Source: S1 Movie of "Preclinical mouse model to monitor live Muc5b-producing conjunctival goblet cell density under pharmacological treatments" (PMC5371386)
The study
The authors made a knock-in mouse in which the gel-forming mucin Muc5b, a secreted mucus protein, is fused at its C-terminal end to green fluorescent protein (GFP). They use it to study mucin-producing goblet cells of the eye conjunctiva in living mice, including in a dry eye model and under drug treatment.

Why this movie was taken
It is part of the basic description of the reporter, in the conjunctiva under the eyelid of anaesthetised mice. Three panels, labelled by genotype: left +/+ (wild type, no GFP), middle ki/+ (one tagged Muc5b allele), right ki/ki (both alleles tagged). Green is the fluorescence signal, meant to report Muc5b-GFP. Imaging is by probe-based confocal laser endomicroscopy: a thin flexible fibre probe is swept by hand under the eyelid, so the field itself moves over the tissue. In the methods, a full round of the eye, starting at the temporal side, takes 25 s. No clock or scale bar is printed; playback speed is not stated.

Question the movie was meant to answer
What fluorescence can be detected in the conjunctiva of living mice of each genotype, and how is it distributed?

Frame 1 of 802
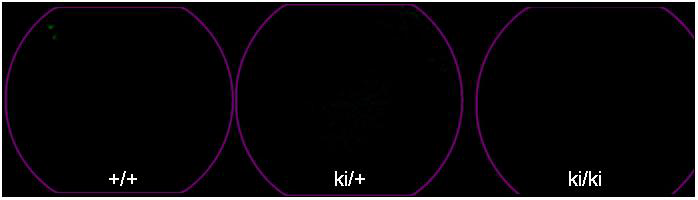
The conjunctiva lines the inner eyelid and folds back onto the eyeball, and goblet cells sit singly or in clusters among its stratified epithelial cells. From other work, these cells build gel-forming mucins in the ER and Golgi, pack them condensed into apical granules, and release them, largely under parasympathetic control, so that they hydrate into the mucus that traps debris and stabilises the tear film. Muc5ac is usually considered the main conjunctival gel-forming mucin, but in wild-type mice antibodies find Muc5b together with Muc5ac in almost all conjunctival mucous cells (PMC3525643), so a Muc5b reporter could mark most of them. Because GFP is fused to Muc5b itself, signal should follow the protein: bright where goblet cells store it, possibly weaker where it has been secreted and diluted. One tagged allele should give less signal than two, and wild-type tissue shows what the eye emits without GFP.

At this moment no goblet cells are recognisable in any genotype. ki/+ has at most a barely perceptible texture, so its probe has probably not yet met mucin-storing epithelium. The ki/ki panel lacks even that texture and is completely blank, so its recording may not have started. The only clear signal is two tiny specks in the wild type, which cannot be Muc5b-GFP; they are probably autofluorescent material or detector background. This darkness therefore says nothing yet about Muc5b expression.

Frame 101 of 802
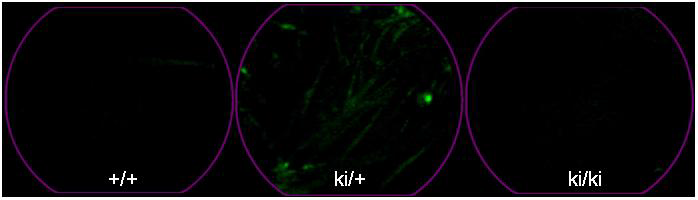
Goblet cells in the ki/ki conjunctiva are holding large stores of Muc5b-GFP. As the probe crossed their territory, sparse cells gave way to a dense band of compact, rounded bodies, single and clustered. The band was then lost, came back within a few frames still loaded, and was lost again, leaving the present dark field. Loss and return this fast cannot be secretion and refilling; the probe must be leaving the patch or lifting off it. The discrete bodies fit mucin packed into apical granules, and their uneven brightness probably reflects different granule loads or depths. Their concentration in a band suggests goblet cells are grouped, perhaps along a conjunctival fold.

The ki/+ tissue shows mostly long, partly branching fibres with a few bright spots, and no comparable goblet cell field yet. Wild type settles what these fibres need: early on, similar long, branching fibres briefly filled its field, about as bright as those in ki/+, and fainter ones and isolated bright spots followed. They are therefore probably autofluorescent rather than Muc5b-GFP. Hairs and cellulose-like particles on the probe are a known source with this reporter and method (PMC5353722); stromal collagen or elastin is less certain. The genotypes are at different sites, so allele dosage cannot yet be judged.

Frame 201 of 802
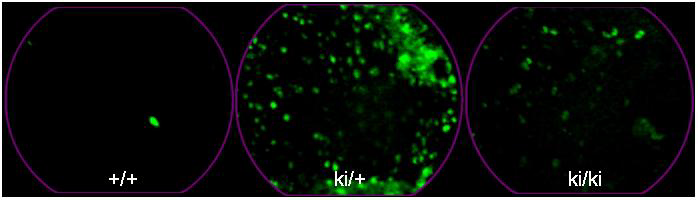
Goblet cells carrying a single tagged allele also store enough Muc5b-GFP to be seen one by one. The ki/+ fibres gave way to darkness, then the probe reached a field crowded with compact, rounded bodies like those in ki/ki. The fibres were gone by then, and similar faint ones recurred in wild type, which strengthens the case that they are autofluorescent material rather than mucin.

Next to these cells, ki/+ shows a bright, hazy patch in which single bodies merge. It could be secreted Muc5b gel lying on the epithelium, or densely packed goblet cells partly out of focus; no cell is seen discharging.

In ki/ki, the goblet cell field first ended abruptly against a dark area, and is now sparser and dimmer. The edge could mark patchy grouping, but the whole group of cells vanished once and returned within a few frames while specks and a small patch at the margin stayed visible. Partial loss of contact could therefore also make such an edge. That ki/+ currently looks brighter argues against reading allele dosage from single views, since site, depth and probe contact probably dominate. Wild type shows no such field, only an isolated, probably autofluorescent particle.

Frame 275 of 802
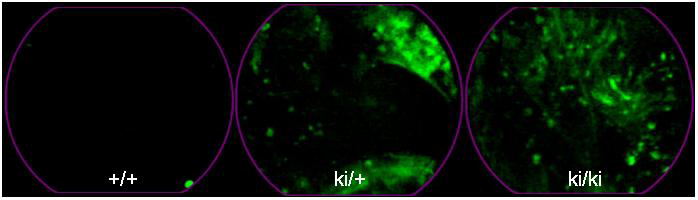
In the ki/+ mouse, the hazy patch now looks like secreted Muc5b-GFP gel riding with the probe. Goblet cells, including a short row that kept its pattern, slid past it and thinned out, while the patch stayed nearly fixed in the field and developed a smooth, curved edge. That edge resembles a mucus–fluid or bubble interface and would suit a cohesive gel clinging to the probe tip. This weakens the earlier alternative of out-of-focus goblet cells, although adherent cell debris remains possible. The loss of discrete cells probably reflects probe travel, not discharge.

In ki/ki, goblet cells became scarce as two long thin fibres arrived abruptly. Rounded cells then returned and changed repeatedly while the fibres stayed in much the same part of the field, so the fibres were carried by the probe and were not part of the epithelium. A hair would do this, and hairs autofluoresce with this method (PMC5353722); a drawn-out mucus strand is the alternative. A sheaf of broad streaks lasted only a moment between fields of discrete cells and was probably smear from fast probe travel. The hazy material now spreading among the cells lasts longer and is probably mucus. Wild type shows only intermittent particles, with no goblet cell field or haze.

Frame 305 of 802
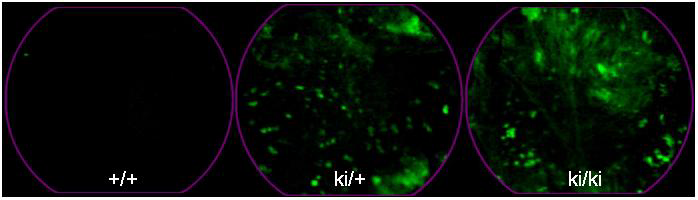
Secreted mucus and stored mucin now separate more clearly in the ki/+ conjunctiva. The bright patch held its smooth edge, which rounded into an arc around a dark, bubble-like space, then quickly deformed and shrank to a remnant as many goblet cells entered the field. Material that bends and gives way like this suits a soft Muc5b-GFP gel, probably squeezed or wiped aside as probe contact changed. The new cells are compact, separate and still loaded, so they came into view rather than filled up or discharged.

In ki/ki, the hazy, streaky material largely kept its place while rounded cells around it changed and tight clusters appeared at its flanks. It therefore probably travels with the probe as drawn-out mucus, which makes fixed tissue fibres less likely, though adherent debris could behave similarly.

In wild type, one particle stayed put at the margin and then vanished; a separate, fainter speck on the opposite margin, seen before it, remains and is probably debris on the probe. The absence of haze there supports a Muc5b-GFP origin, although equivalent probe contact is not assured.

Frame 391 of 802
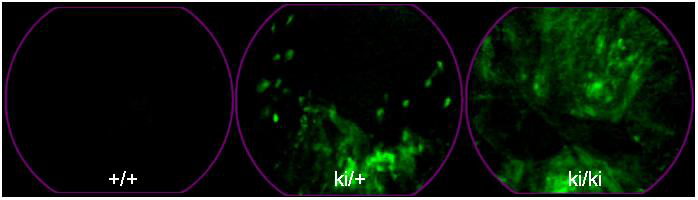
Secreted mucus now dominates the ki/ki field, probably as a cohesive Muc5b-GFP gel gathering on the probe. The streaky patch spread, a second mass appeared opposite it, and thin strands bridged dark, rounded gaps. This folded pattern then held almost still while the surrounding goblet cells dwindled, which strengthens the case for material travelling with the probe. The cells may have been left behind, covered by gel or held out of focus; the frames do not show them emptying.

In ki/+, loaded goblet cells first crowded the field, then gave way to a smooth, forked strand with concave edges, as expected of a viscoelastic gel being stretched. Near-darkness followed, with a few cells at one margin, before separate cells returned beside bright, ragged material, probably freshly gathered mucus. Some fibres I earlier called autofluorescent in the knock-ins could therefore be mucus strands.

Wild type shows only a transient particle and a fading speck, consistent with the haze coming from Muc5b-GFP.

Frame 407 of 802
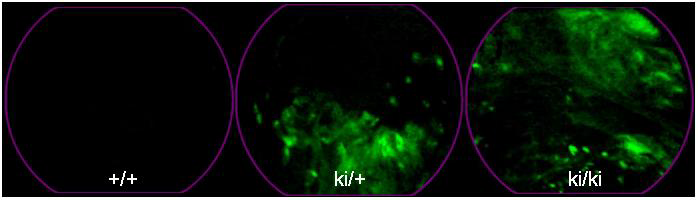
The ki/ki gel appears to yield under shear, as expected of a soft Muc5b-GFP mucus. The two masses first kept their folded form with only slow drift. The lower one then stretched into oblique bands and abruptly gave way, leaving a compact bright remnant to one side, while the upper mass was drawn the same way and frayed into streaks. A probe moving again over the conjunctiva probably dragged this mucus off its tip.

As the lower mass broke up, compact goblet cells entered from the field's edge and lay in a short row where it had been. They arrived already loaded, which fits mucin retained in granules and argues against the earlier loss of cells being mass discharge. Probe travel explains their entry better than simple uncovering.

In ki/+, the ragged material spread into a continuous, looped sheet while flanking cells became fewer. This is probably mucus gathering, though crowded goblet cells may contribute to its lumpy texture. Wild type stayed essentially dark.

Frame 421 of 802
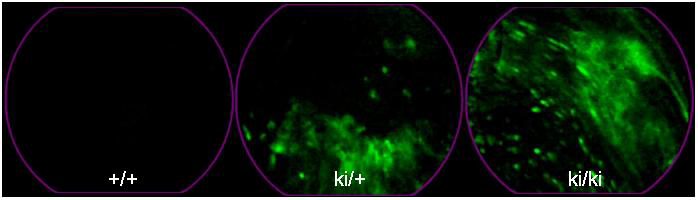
Gel and epithelium move separately in the ki/ki conjunctiva. The upper mass first held its place, its internal folds tightening into swirls, while the short row of goblet cells was carried off, followed more slowly by the lower remnant. Many loaded goblet cells then swept in from the opposite side, and only late did the mass itself shift and draw out obliquely, trailing a thin strand. A cohesive Muc5b-GFP gel, partly held by the probe and sheared against the tissue, would do this. The goblet cells' stretched outlines share its direction and are probably partly scan distortion. Their compact, separate stores show no sign of discharge, and their density again suggests grouping.

In ki/+, the sheet's loops softened into streaks, but it drifted only slightly, roughly with the neighbouring cells. This fits mucus resting on the epithelium or crowded goblet cells as well as gel gathered on the probe, so my earlier reading is less secure. Wild type remains dark.

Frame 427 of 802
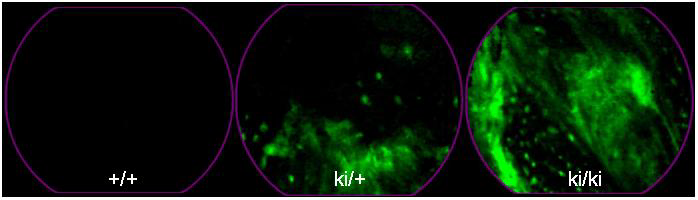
The ki/ki gel was held by the probe at first, then began to slide. The mass drawn out obliquely in the last note quickly regained a rounded whorl and for a few frames kept its place, together with a faint veil beside it, while goblet cells around and beneath them shifted or were replaced. A viscoelastic Muc5b-GFP gel might recoil like this, but the goblet cells became rounder at the same moment, so the earlier stretch may have been largely scan distortion and elastic recoil is not shown. The mass then moved by roughly a tenth of the field width as its folds softened again.

As it moved, a much brighter, coherent band swept in abruptly along the opposite flank. It is probably a dense mucus strand, although a fold packed with goblet cells could look similar. It did not build up from its neighbours, whose stores stayed compact and separate, so sudden secretion is unlikely.

In ki/+, the lumpy sheet and nearby goblet cells drifted slowly in roughly the same direction. This favours mucus resting on the epithelium, or crowded goblet cells, over gel carried by the probe. Wild type stays dark.

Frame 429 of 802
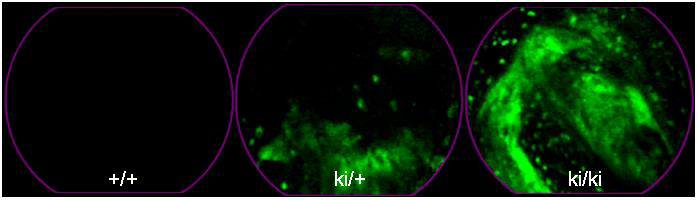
The bright band and its neighbouring goblet cells in the ki/ki conjunctiva move together, which suits a band attached to or resting on the epithelium. As it slid inward, the cells beside it shifted by a similar distance in nearly the same direction. The central mass did not stay behind: its bright ridge moved by about a tenth of the field width, roughly at right angles to the band, while its lower part moved less, and cells lying between band and mass moved in an intermediate direction. One surface of mucus and epithelium turning or rucking up under the probe, with some scan distortion, explains this graded motion at least as well as separate pools of gel on the probe and mucus on the tissue.

The band's outer edge is now exposed, showing an arch with dark epithelium and compact, loaded goblet cells on both sides. Its smooth, streaky texture favours a Muc5b-GFP mucus strand, but a conjunctival fold packed with goblet cells would also travel with its neighbours and remains possible. The newly visible cells came into view already loaded, so this is not discharge.

In ki/+, sheet and cells shifted only slightly. Wild type remains dark.

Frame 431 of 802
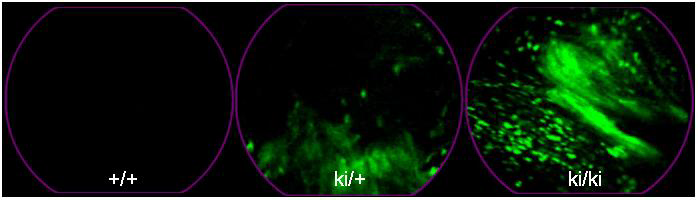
The ki/ki conjunctiva now shows a densely packed goblet cell territory just behind the bright band, its cells still full of stored Muc5b-GFP. The band slid rapidly inward and came to lie against the central mass, probably the same arch seen in the last note, though so large a jump makes its identity less than certain. Dozens of compact bodies, single and in tight clusters, followed in its wake. The space between them stays dark, so this epithelium carries little visible mucus, and its cells entered already loaded rather than filling or discharging.

The cells are drawn out along nearly the same oblique axis as the band, which suggests fast probe travel distorting the scan more than true cell elongation. Band and mass now overlap, so the frames no longer show whether they are one body of mucus or two; mucus pushed together, or a fold crossing beneath gel, would both fit.

In ki/+, the neighbouring goblet cells moved on by about a fifteenth of the field while the bright part of the lumpy sheet barely followed, as mucus slipping over the epithelium would. Scan distortion could contribute, but a clump of crowded goblet cells should have moved with its neighbours. Wild type remains dark.

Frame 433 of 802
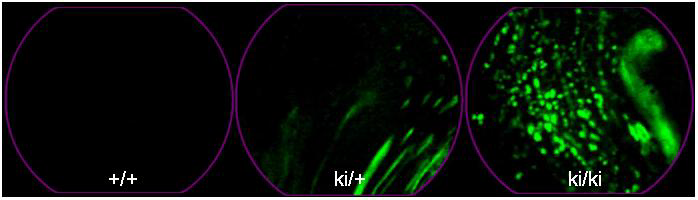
The ki/ki goblet cells regain compact, rounded outlines as the bright band moves toward the field's edge, so their earlier elongation was mostly scan distortion. The tight cluster beside the band's lower end apparently stays with it, and the loaded cells behind shift the same way, which strengthens the case that the band is anchored to or resting on the epithelium. Its smooth hook around a dark space resembles the earlier arch and suits a folded Muc5b-GFP mucus strand, although a conjunctival fold is still possible. The central mass is no longer separate: it was probably swept off the probe or merged into the hook, so its hold on the probe was only temporary.

In ki/+, the lumpy sheet abruptly gives way to parallel, tapered streaks, with small bodies drawn out along the same axis. Rapid probe travel probably smears goblet cells and clusters here, while the faint curved strand may be sheared mucus. Neither knock-in shows cells discharging, and wild type remains dark.

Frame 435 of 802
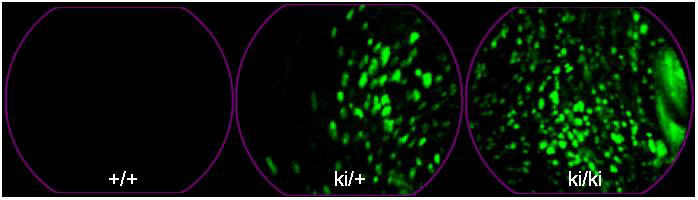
The ki/ki band moves as part of the epithelial surface, which argues against gel held by the probe. Its hook slid further toward the field's edge, and the small goblet cells beside its bend and the tight cluster near its lower limb moved the same way, though not all by the same amount. The upper limb now looks like a broad, faintly striated lobe, with the dark space reduced to a slit. Anchored Muc5b-GFP mucus being folded would look like this, but a conjunctival fold turning under the probe fits too. Loaded goblet cells fill the epithelium behind it.

In ki/+, the tapered streaks and faint strand are gone, replaced by many separate, slightly elongated goblet cells. This supports smearing of at least the smaller bodies by probe travel, although the longest streaks could still have been mucus. These cells stop along a fairly sharp border with dark tissue, again indicating patchy grouping. Their stores look about as bright as those in ki/ki, so dosage remains unresolved. Wild type stays dark, and no discharge is visible.

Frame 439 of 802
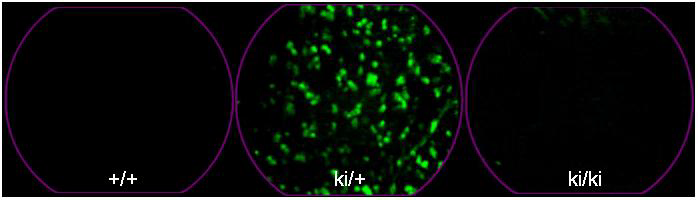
The ki/ki field loses its goblet cells within a few frames, too quickly and completely for them to have emptied their stores. They were still loaded when their far rows became stretched beside a newly dark margin; soon only faint streaks and a speck remained. The probe probably crossed a sharp goblet cell border or lost contact with the epithelium. Just beforehand, the bright band shrank to a hazy, rounded lobe that shifted in about the same direction and distance as nearby cells, again placing it on the tissue. No bright gel remains in the dark field, which fits the idea that the earlier gel on the probe was only temporary, although secretion too thin to detect is possible.

In ki/+, goblet cells now fill most of the field, rounder after another brief stretch and still loaded. A thin strand runs among them, probably mucus, though a tissue fibre would look similar. Wild type remains dark.

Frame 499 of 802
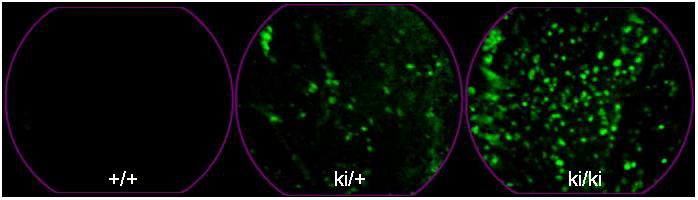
The ki/ki probe finds goblet cell territory again, with stores intact, so the preceding darkness was not exhaustion of mucin. A few loaded cells returned first, including one pair recognisable for a while. Then a dense population entered with an abrupt edge against dark tissue and soon filled most of the field. This supports sharply bounded goblet cell groups, although uneven probe contact could also produce an edge. The bright clumps now at one flank may be crowded goblet cells or mucus.

In ki/+, crowded, loaded cells persisted at first, then the centre quickly lost most of its discrete bodies and gained a faint, speckled haze, while a rim of cells remained. Diluted, secreted Muc5b-GFP would look like this, but so would goblet cells slipping out of focus or a thin fluid layer beneath the probe; no cell is seen emptying. The haze later shifted aside, leaving sparser, dimmer cells. With ki/ki now brighter and ki/+ brighter earlier, site and contact still confound dosage.

Wild type briefly showed one bright particle at the field's margin, which dropped within a few frames to a barely visible smudge in the same place. Neither can be Muc5b-GFP; the smudge may be only an image residue of the particle.

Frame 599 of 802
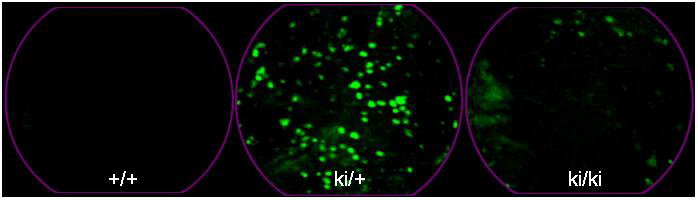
Secreted mucus apparently clings to both knock-in probes while stored Muc5b-GFP comes and goes beneath it. In ki/ki, the clumps at one flank merged into a hazy, scalloped patch that stayed in place as goblet cells streamed past and briefly stretched. This favours gel on the probe over crowded cells, and its later fading suggests thinning or dilution, though bleaching is possible. The central cells dimmed together before disappearing, and a few cells now line the rim. Lost central contact or fluid under the tip would explain this better than emptying, much as in the earlier ki/+ haze.

In ki/+, discrete cells nearly vanished, exposing faint branching strands, then loaded cells returned abruptly and still crowd the field. Some strands and hazy patches kept roughly their positions as the cells changed, so they are probably adherent mucus rather than tissue fibres. ki/+ is again the brighter knock-in, so dosage remains unresolved. The wild-type panel has stopped changing altogether, without even the faint flicker that dark knock-in fields keep. Its recording has probably ended on a held image, so it no longer serves as a live control.

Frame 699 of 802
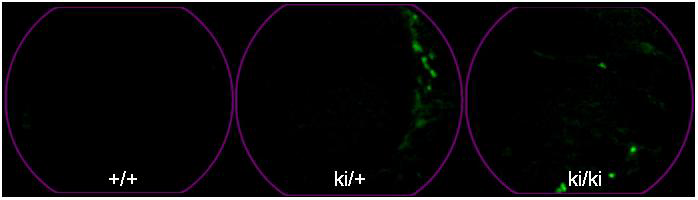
Stored Muc5b-GFP leaves the ki/+ field by displacement rather than by emptying. Loaded goblet cells were repeatedly replaced by others, became densest midway, then stretched along a shared axis, probably from faster probe travel. They soon remained mainly along one flank beside faint streaks, and now a narrow, partly hazy band lies on the opposite flank. A goblet cell border or partial loss of contact would explain this; synchronous discharge would not shift signal from side to side. The earlier haze did not persist through the dense phase, so any adherent mucus there was temporary.

In ki/ki, the fan-like patch and a small body on the far flank kept their places while other cells faded, then the patch disappeared as a few new bright cells appeared. Gel could have been wiped from the probe, but the near-stationary view also allows mucus on paused tissue. A thin strand is now visible, possibly mucus or a tissue fibre. The wild-type panel is still frozen and gives no comparison here.

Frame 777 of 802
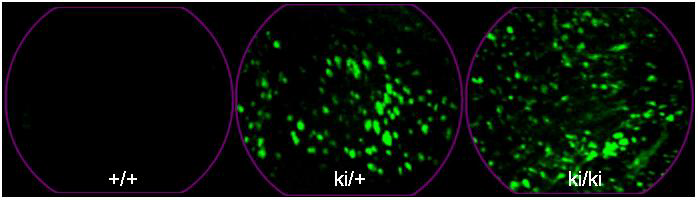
Secreted Muc5b-GFP again forms a layer separate from the loaded goblet cells, now in both knock-ins. In ki/ki, goblet cells appeared along the rim as a central haze grew into a broad, smooth sheet with concave edges and almost no cells visible within it. The sheet then vanished quickly, leaving faint oblique streaks. Mucus or mucin-rich fluid trapped under the probe would explain this, holding the epithelium out of focus until it was displaced. This favours a fluid or mucus layer for the earlier central hazes too. Loaded cells then filled the field, some streaks persisting among them.

In ki/+, a faint sheet kept its straight border in nearly the same place while the cells changed, so it probably clung to the probe. It was lost around a fast sweep. Cells stretched along two different axes at different times and were compact in between, confirming scan smear.

Both knock-ins now show comparably crowded, bright stores, so dosage remains unresolved. The frozen wild-type panel cannot show whether such sheets form without the tag.

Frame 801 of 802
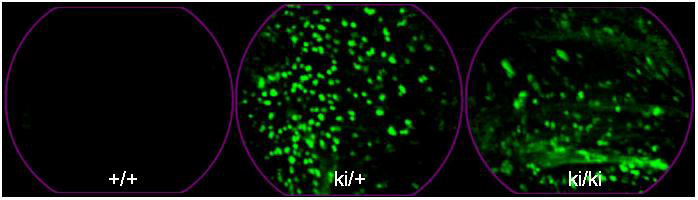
Secreted Muc5b-GFP and stored mucin again appear side by side, most clearly in ki/ki. As crowded goblet cells thinned there, a hazy patch entered at one flank, spread into a band, then sharpened into long, nearly parallel strands, while a fainter veil settled opposite. The earlier oblique streaks gave way to this new alignment, as expected of pliable mucus drawn out by shear, although a tissue fold could contribute.

In ki/+, loaded goblet cells changed quickly, then a recognisable cluster glided steadily across as a dense group followed. Their spacing held, so arrival rather than refilling explains the rise in signal. A small hazy patch drifted the same way but covered only about two thirds of the cells' distance, suggesting mucus slipping over the epithelium.

Both knock-ins thus show patchily grouped, Muc5b-storing goblet cells and probable secreted mucus. Wild type showed neither while its panel was still changing, only autofluorescent fibres, particles and specks; the still image now on view adds nothing. No cell was seen discharging, and unmatched sites leave allele dosage unresolved.

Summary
Conjunctival goblet cells store gel-forming mucin in apical granules and, as known from other work, secrete it to hydrate into mucus. Here Muc5b-GFP appears as compact, discrete bodies in both knock-ins, consistent with stored mucin. No clock is printed, so times are frame numbers. Frame 1 is essentially dark, with the ki/ki panel still blank. Loaded cells appear in ki/ki from about frames 25–45 and in ki/+ from about frame 177, then come and go as the probe travels. Hazy sheets, strands and arches accompany them, in ki/+ from about frame 187 and most strongly in ki/ki from about frames 265 to 435. Some kept their place while cells passed, probably gel on the probe; others moved with the cells, as anchored mucus or a conjunctival fold would. Dense goblet cell fields recur in ki/ki (about 479–550 and 775–800) and in ki/+ (435–470, much of 527–665, and the end). Cells entered already loaded and left by displacement or lost focus; none visibly discharged. Wild type showed a brief burst of long fibres (frames 7–11), fainter fibres, particles and specks, and stopped changing by about frame 513, so its recording had probably ended.

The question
The movie answers this partly. Detection is clear: both knock-ins show numerous bright, goblet-cell-like bodies, about 13–16 µm across if the field matches that of the study's other movie, which has a scale bar. Wild type shows no comparable field in the part that was recorded, so this signal very probably reports Muc5b-GFP. Its fibres were about as bright as those in ki/+, so fibres do not need the tag; hairs and cellulose-like particles autofluoresce with this reporter and method (PMC5353722). The wild-type control covers only about the first two thirds of the movie, and its dark frames cannot prove contact with epithelium. Distribution is partly resolved: signal lies in single and clustered cells, dense in some areas and absent in others, plus diffuse material that is probably secreted mucus. Allele dosage is not resolved: either knock-in can be the brighter one, the brightest bodies reach the display maximum in both, and sites, depth and contact are unmatched. The anatomical map also remains unknown.

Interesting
First, Muc5b-GFP probably occupies a secreted pool as well as granules: ki/ki material at frames 339–425 held together, bridged dark gaps and stretched. The tagged mucin may therefore assemble into cohesive gel. Elastic recoil is not shown, because cells lost their stretch at the same moment as the gel. Confidence is moderate, since folds, debris and scan distortion contribute. Rinsing, anti-Muc5b staining of the washings and particle-tracking rheology would test this.

Second, goblet cells seem grouped with sharp borders (ki/ki near 479), perhaps reflecting local differentiation niches or folds. In other work, goblet cells form clusters in mouse conjunctiva, and in the rat they are denser in the fornix than on the bulbar surface (PMC6820527). Confidence is moderate because whole groups also vanished and returned within a few frames (81 and 145), as loss of contact would cause. Dark areas full of Muc5b-negative goblet cells are unlikely, since almost all mouse conjunctival mucous cells stain for both Muc5b and Muc5ac (PMC3525643). Whole-mount conjunctiva with both mucins and epithelial markers would map the borders.

Third, neighbouring cells differ in brightness, yet single-allele cells can look as bright as double-allele ones (frame 801). Granule load or secretory history may outweigh gene dose. Confidence is low, given depth and display saturation. Quantitative confocal imaging of matched regions, with Muc5b protein measurements before and after cholinergic stimulation, would test it.

